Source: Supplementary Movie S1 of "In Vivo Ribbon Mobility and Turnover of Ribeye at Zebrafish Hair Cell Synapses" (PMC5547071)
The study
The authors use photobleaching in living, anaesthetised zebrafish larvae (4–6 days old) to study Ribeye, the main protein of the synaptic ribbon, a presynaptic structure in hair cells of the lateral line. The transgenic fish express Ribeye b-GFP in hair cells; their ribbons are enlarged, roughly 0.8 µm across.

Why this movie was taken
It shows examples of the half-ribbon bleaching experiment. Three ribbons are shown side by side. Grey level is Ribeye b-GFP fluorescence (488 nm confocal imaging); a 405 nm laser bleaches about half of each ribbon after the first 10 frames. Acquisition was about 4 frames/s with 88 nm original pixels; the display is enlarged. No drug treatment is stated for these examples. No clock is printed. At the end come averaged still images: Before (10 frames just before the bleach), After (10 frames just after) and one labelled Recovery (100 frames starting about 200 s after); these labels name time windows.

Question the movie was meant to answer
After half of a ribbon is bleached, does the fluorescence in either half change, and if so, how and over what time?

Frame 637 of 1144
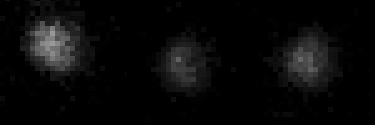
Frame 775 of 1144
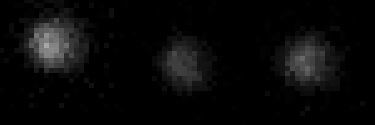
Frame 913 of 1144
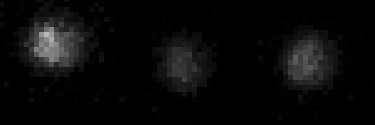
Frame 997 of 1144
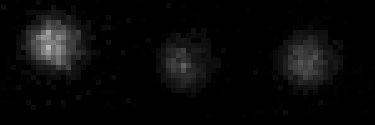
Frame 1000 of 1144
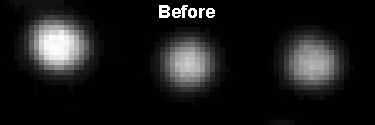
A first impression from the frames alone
A common residual imbalance: mixing slows with the bleached half near 60% of its neighbour. Seen: change is slight after about 160 s, yet all peaks still lie on the spared side, and each bleached half ends near 60% of the spared half relative to start, although the bleach left different totals. Inference: a shared tightly held Ribeye fraction, or a second, much slower exchange. Optical blur and chance tilt would not be expected to give the same ratio in three ribbons. A bound core and exchanging remainder could be structural layers of the ribbon.

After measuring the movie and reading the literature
Half-bleached ribbons remain unevenly mixed after four minutes
Four minutes after half of a synaptic ribbon is bleached, the bleached half in all three filmed ribbons still holds only about 60% of its neighbour's relative brightness; the paper already reports this as an immobile share of the protein, and the film is too short to say whether that share is truly fixed or just slow.

What could not be tested comes first: the movie ends about 250 s after the bleach, so it cannot show whether the leftover imbalance ever disappears; nothing places slow Ribeye in a core; and there is no second movie.

Ribeye builds the ribbon that holds synaptic vesicles in hair cells. If it were fully free, bleaching half should be followed by complete evening out. In 3 of 3 ribbons it is not. Relative to pre-bleach signal, bleached/spared rises from about 0.2 to 0.64, 0.60 and 0.61, although the ribbons kept 43%, 27% and 40% of their total. The figure depends on the region: narrow boxes give 0.58, 0.48 and 0.49. Measures independent of position agree: late profiles are about 11% narrower than before and skewed, and an image fit that returns full mixing on pre-bleach frames ends at 51-59%.

The authors re-centred frames and shifted them with recovery. One 17.6 nm step changes the ratio by about 0.05, so the exact value is soft, but a pure shift fits worse in 3 of 3. In simulation, blur leaves almost no imbalance after mixing.

Single-coefficient mixing is the worst description in 3 of 3 ribbons, also when correlated noise is allowed. Two pools, or subdiffusion, do better. Whether the second pool is bound or slow is open. After 157 s the imbalance still falls in 3 of 3, but after 200 s it clearly falls in 1 of 3; the middle ribbon is flat. A slow decay beats a constant clearly in 1 of 3, ties in the left and slightly loses in the middle. Late skew slopes are not convincing. Similar ratios in three ribbons do not show a fixed structural fraction, since similar kinetics from a similar start give the same.

The paper already reports the central point. The bleached side reaches 27% where 42% is expected, 'suggesting that only 64% of Ribeye is mobile', citing this movie. Fig. 2b shows the two halves failing to meet and Fig. 2e the displaced 250 s profile. The movie's boxes give 0.76, 0.66 and 0.62 of the whole-ribbon level. That a lasting offset equals the immobile fraction is general half-bleach reasoning. The paper does not ask whether the residue still decays; it fits one exponential and scaled simulations. That question stays open and would need sparse imaging for 30-60 min, with registration that does not depend on recovery.

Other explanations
1. Registration artefact. Frames were centred by Gaussian fit, then shifted as a function of recovery; the last Gaussian centre is still 5.3-5.8 subpixels to the spared side in 3 of 3, and moving the image 5-6 subpixels would equalise the halves. Against it as sole cause: width and skew have not recovered, and a pure shift fits the last window worse than the mixture in 3 of 3 (residual 2.4-4.9 times larger than the mixture with common shift, 1.7-2.1 times larger than the unshifted mixture). It may bias the 60%. Sole cause: about 0.05.
2. One slow diffusion coefficient: worst in 3 of 3. About 0.05.
3. One population with subdiffusive mixing: as good as two pools in two ribbons and best in the right one (BIC -338 against -331; not repeated with AR1). About 0.25; included in the 'heterogeneous or anomalous' 0.85.
4. Optical blur alone: in the blurred-sphere simulation imbalance falls to about 0.01 after mixing. Rejected under that model.
5. Rotation of a solid pattern: the vertical gradient is nearly constant while the horizontal one decays, and the vertical offset exists from the first post-bleach window. Not supported.
6. Focus drift: single plane, not directly testable here; total signal stays near constant and the authors report minimal z drift in 5 z-stack experiments.
7. Chance agreement of ratios: n = 3 with similar starting ratios; similar kinetics give similar ratios under most models, so agreement does not show a fixed structural fraction.

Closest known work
PMC5547071 (source, opened in full): the same residual imbalance, read as 64% mobile. Left as new: only a test, in 3 ribbons, of whether the residue is still decaying, which is inconclusive.
PMC9758202 (opened, keyword passages): in half-bleach analysis an immobile fraction leaves an offset between the halves equal to that fraction; same principle, other structures.
PMC12286606 (opened, keyword passages): cites the source for mobile Ribeye and treats ribbons as condensates; no new half-bleach data in those passages.
PMC13585721 (opened, keyword passages): describes mobile and immobile fractions and scaffold-intrinsic mobility, citing the source among others; its own data in those passages are precursor movements.
PMC4160224 (opened, keyword passages): exogenous B-domain sits at the basal end of zebrafish ribbons, so ribbons have internal organisation; no mobility data in those passages.
PMC5490065 (opened, keyword passages): enlarged ribbons in zebrafish; no mobility data in those passages.

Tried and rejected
Rotation; blur alone and single-D diffusion; pure misregistration. A complete plateau by 160 s is disfavoured (slopes after 157 s in 3 of 3), but a plateau by 200 s is not excluded in 2 of 3. Results against continued mixing: sx/sy late slope flat in 2 of 3, skew late slopes not convincing in any, constant residue slightly better than slow decay in the middle ribbon. Withdrawn after the AR1 test: 'slow pool better in two ribbons'. Six searches found no other half-bleach study of ribbons.

